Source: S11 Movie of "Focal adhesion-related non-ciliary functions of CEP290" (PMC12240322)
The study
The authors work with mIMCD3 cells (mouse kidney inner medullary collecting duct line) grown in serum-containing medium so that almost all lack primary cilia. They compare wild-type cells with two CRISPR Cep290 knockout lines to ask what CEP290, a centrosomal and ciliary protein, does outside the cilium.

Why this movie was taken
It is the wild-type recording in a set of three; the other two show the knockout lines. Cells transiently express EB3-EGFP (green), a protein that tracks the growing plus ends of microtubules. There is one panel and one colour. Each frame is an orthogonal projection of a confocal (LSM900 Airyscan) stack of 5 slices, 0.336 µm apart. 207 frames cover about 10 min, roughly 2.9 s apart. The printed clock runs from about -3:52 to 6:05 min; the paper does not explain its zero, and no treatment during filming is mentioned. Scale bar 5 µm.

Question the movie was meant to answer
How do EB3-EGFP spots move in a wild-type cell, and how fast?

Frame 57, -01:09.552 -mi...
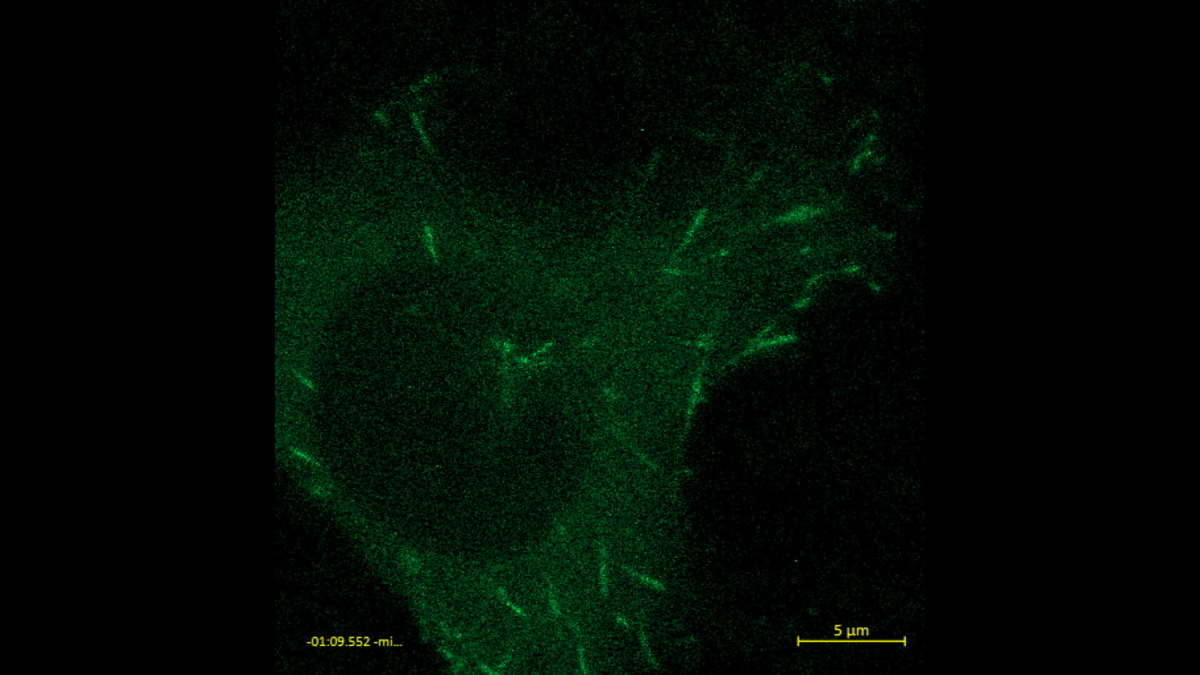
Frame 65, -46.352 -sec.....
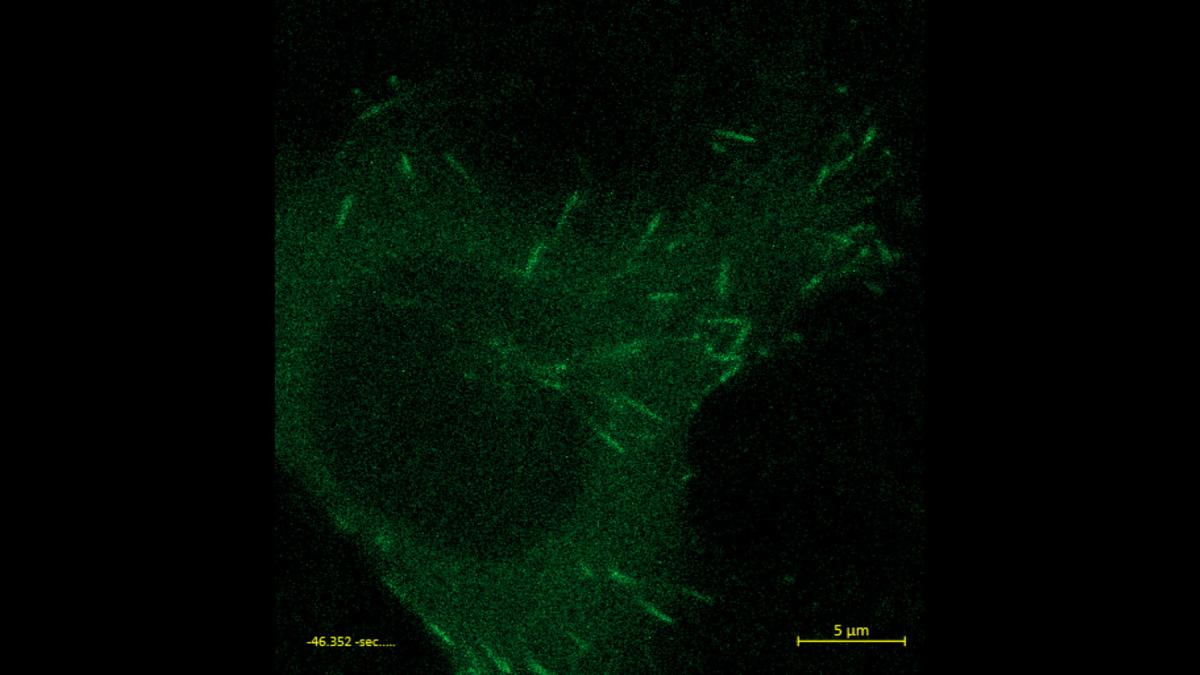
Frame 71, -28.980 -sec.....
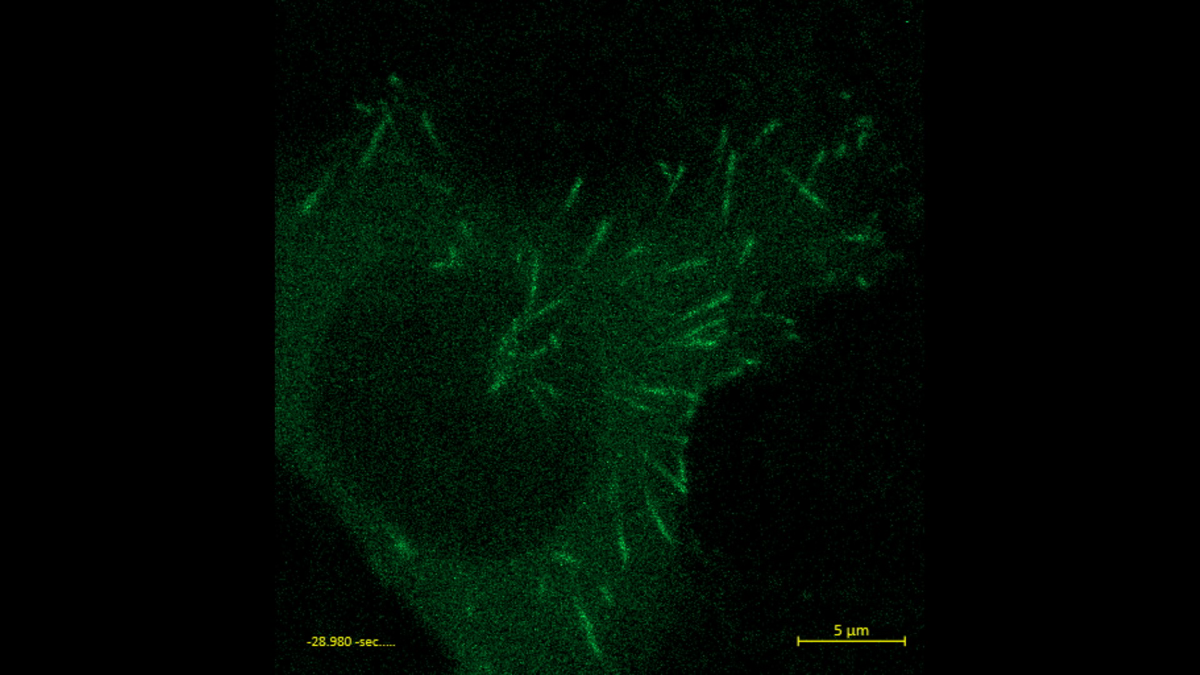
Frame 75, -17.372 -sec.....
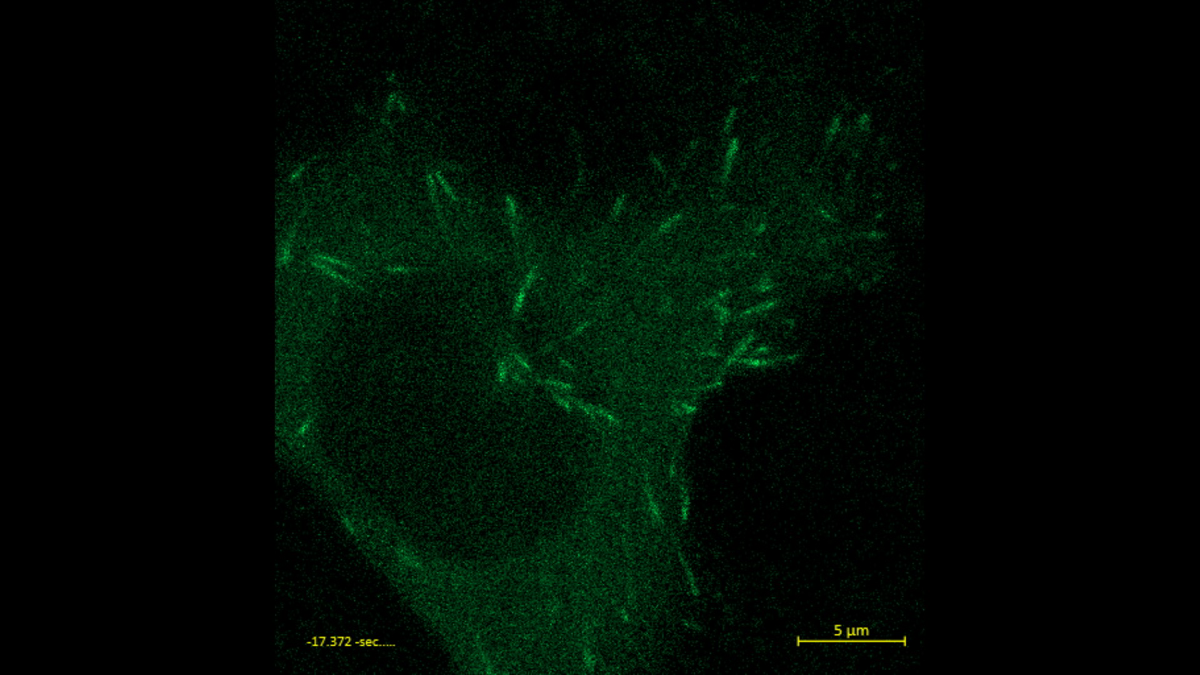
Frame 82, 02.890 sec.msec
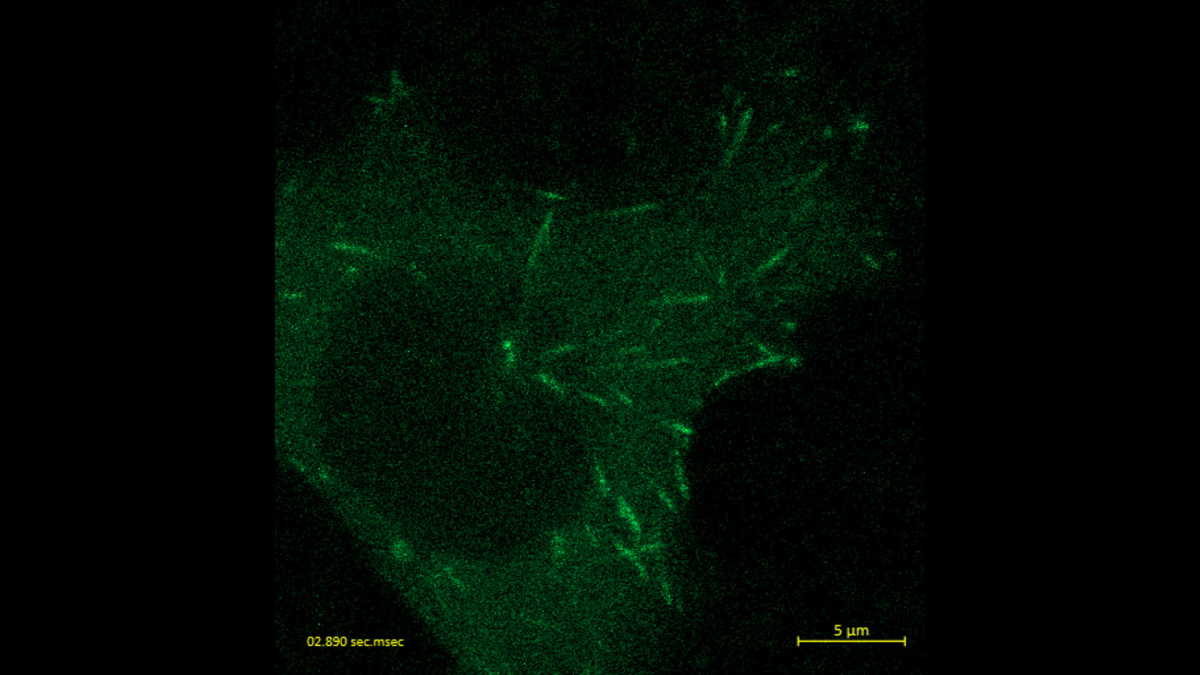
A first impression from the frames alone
The centrosomal region releases plus ends in irregular pulses whose direction shifts. Seen: the focus alternates between crowded (frames 53, 71, 77, 101, 105, 118, 121, 130, 148) and nearly bare (frames 65, 89, 112, 142). The favoured sector changes: toward the concave edge near frame 75, toward the protrusion at 82, all round at 105, and upward at 130-136. The notes put strong gatherings about 25-55 s apart. Inference: nucleation, release or regrowth at the centrosome may be gated, for example by fluctuating pericentriolar activity or by local tubulin or EB use. Steady random emission of few tips could also look bursty, and no test against it was made. The background does not predict pulses. A centrosomal protein such as CEP290 could plausibly affect them even if mean speed hardly changes.

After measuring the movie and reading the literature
Centrosome "pulses" look random; direction shift likely focus drift
In one filmed cell, growing microtubule tips leave the centre at irregular moments but no more irregularly than steady random release would give, and the one lasting shift in their direction coincides with the image plane apparently drifting away from the centre.

What could not be tested comes first: no z-slices and no centrosome marker are published, and there is one cell per genotype. The cause of the direction change, and any role of CEP290, therefore stay open.

Microtubules in this wild-type cell radiate from a focus beside the nuclear notch, probably the centrosome. The first reader saw it fill and empty, saw the favoured direction change, and suggested gated release. The fluctuation is visible, and so is an upward fan over frames 124-138. But the nine frames named as crowded span the 45th to 90th percentile of crowding and the four bare ones the 11th to 28th: modest ups and downs, not two states.

I counted tips crossing a ring 2 µm out: 92 in frames 3-125. Automatic counting merges neighbouring tips and makes emission look too regular, so synthetic cells went through the same steps. Steady random emission gave a focus variability of 0.27-0.28 +/- 0.03; irregular gating gave 0.30 (twofold), 0.35 (threefold) and 0.39 (fourfold); the real cell gave 0.24. A regular 41 s rhythm would also have shown. Against this reading, one of four counting windows (8 frames, Fano 0.95) lies above random expectation, and twofold gating cannot be separated. The fan is not a significant cluster, and tips released close in time share a direction no more than expected. Both knockout cells are likewise no more variable than random.

One directional change is solid. Release toward the nuclear side goes from 36 of 89 events to 0 of 25 after frame 122; corrected for searching all sectors and times, p=0.008, whereas frames 3-121 alone show no shift (p=0.67). The view changes too: focus contrast falls, the nuclear outline enlarges, its notch closes, tips over the nucleus vanish while the protrusion keeps its tips and thin areas gain. A stack sliding toward the substrate would do this. Yet those signs are strongest after frame 170, later than the sector loss, and tips in the spreading upper-left area rise from about frame 120, so true reorientation keeps about one chance in five. KO1 shows no such loss (p=0.86); KO2 hints at one (p=0.07).

The source paper reports mean velocity and fixed regrowth only. Earlier work counted about 28 tips per minute from interphase centrosomes; 15 are detected here as a lower bound. The finding reduces to ordinary random emission, plus a probable focus drift that makes the last third of this recording sample a different part of the cell.

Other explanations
1. Gated nucleation or release. For: the visible fan at 124-138; 8-frame Fano 0.95. Against: focus CV 0.24 against 0.35 (3:1) and 0.39 (4:1); no spectral peak; fan not significant. Weak gating near 2:1 cannot be separated. About 8%. Pericentriolar activity, tubulin or EB supply are untested: no such marker was filmed.
2. True reorientation of the aster toward the spreading upper edges. For: upper-left tips rise from about frame 120 (6 to 8-12 per frame), the same time as the sector loss; KO2 hints at a similar loss. Against: focus, notch and tips over the nucleus later vanish together. About 20% as main cause; can coexist with drift.
3. Tips following one another on the same path 3-6 frames (about 9-17 s) apart within 30 degrees: wild type 66 seen, 52 expected (p=0.02, uncorrected); KO2 69 against 54 (p=0.02); KO1 131 against 130. Shorter gaps show fewer pairs than expected, as detector exclusion would give. Could be split detections. About 30% real.
4. Bleaching or duplicated frames: overall intensity 11.3 at both ends, no duplicates. Excluded for the wild type; KO1 dims from 8.5 to 6.0.

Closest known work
Nearest, passages opened: PMC4074188, Cep192 in interphase U2OS with EB1-GFP, frames every 3 s: 28.4 tips per minute leave the centrosome, 10.9 after depletion. Same: counting tips leaving an interphase centrosome live. Differs: mean rate only, no timing statistics or direction in the passages read. Here 15 per minute are detected, a lower bound because the pipeline undercounts. Left as new: only a negative test of burstiness in one cell.
PMC9879976 (queried, no matching passage; abstract only): ch-TOG controls nucleation at interphase centrosomes; no pulse claim in the abstract.
PMC12240322: the source.
Searches for pulsatile, oscillating or Poisson centrosomal nucleation gave no direct match; that is not proof of absence.

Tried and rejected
Whole-movie Fano factor (frames 3-204) exceeds Poisson at 10-15 frames (1.90, 2.51; p 0.011, 0.002) but not once the out-of-focus end is removed (frames 3-170: 0.81, 1.34).
First simulations were imperfect: one made real counts look slightly over-dispersed, one had a dimmer focus than the real cell. Checks match focus and ring crowding; a check also nearly matches the wild-type count (97 against 92). KO simulations still overcount (144 against 117-126; 96 against 72-78).
The outward filter does not separate outward from inward motion at the threshold used (114 against 123 events), so events are ring crossings, outward by eye only. Fitted speeds are unreliable and unused.
The crossing counts are automatic; no manual tracking was done.

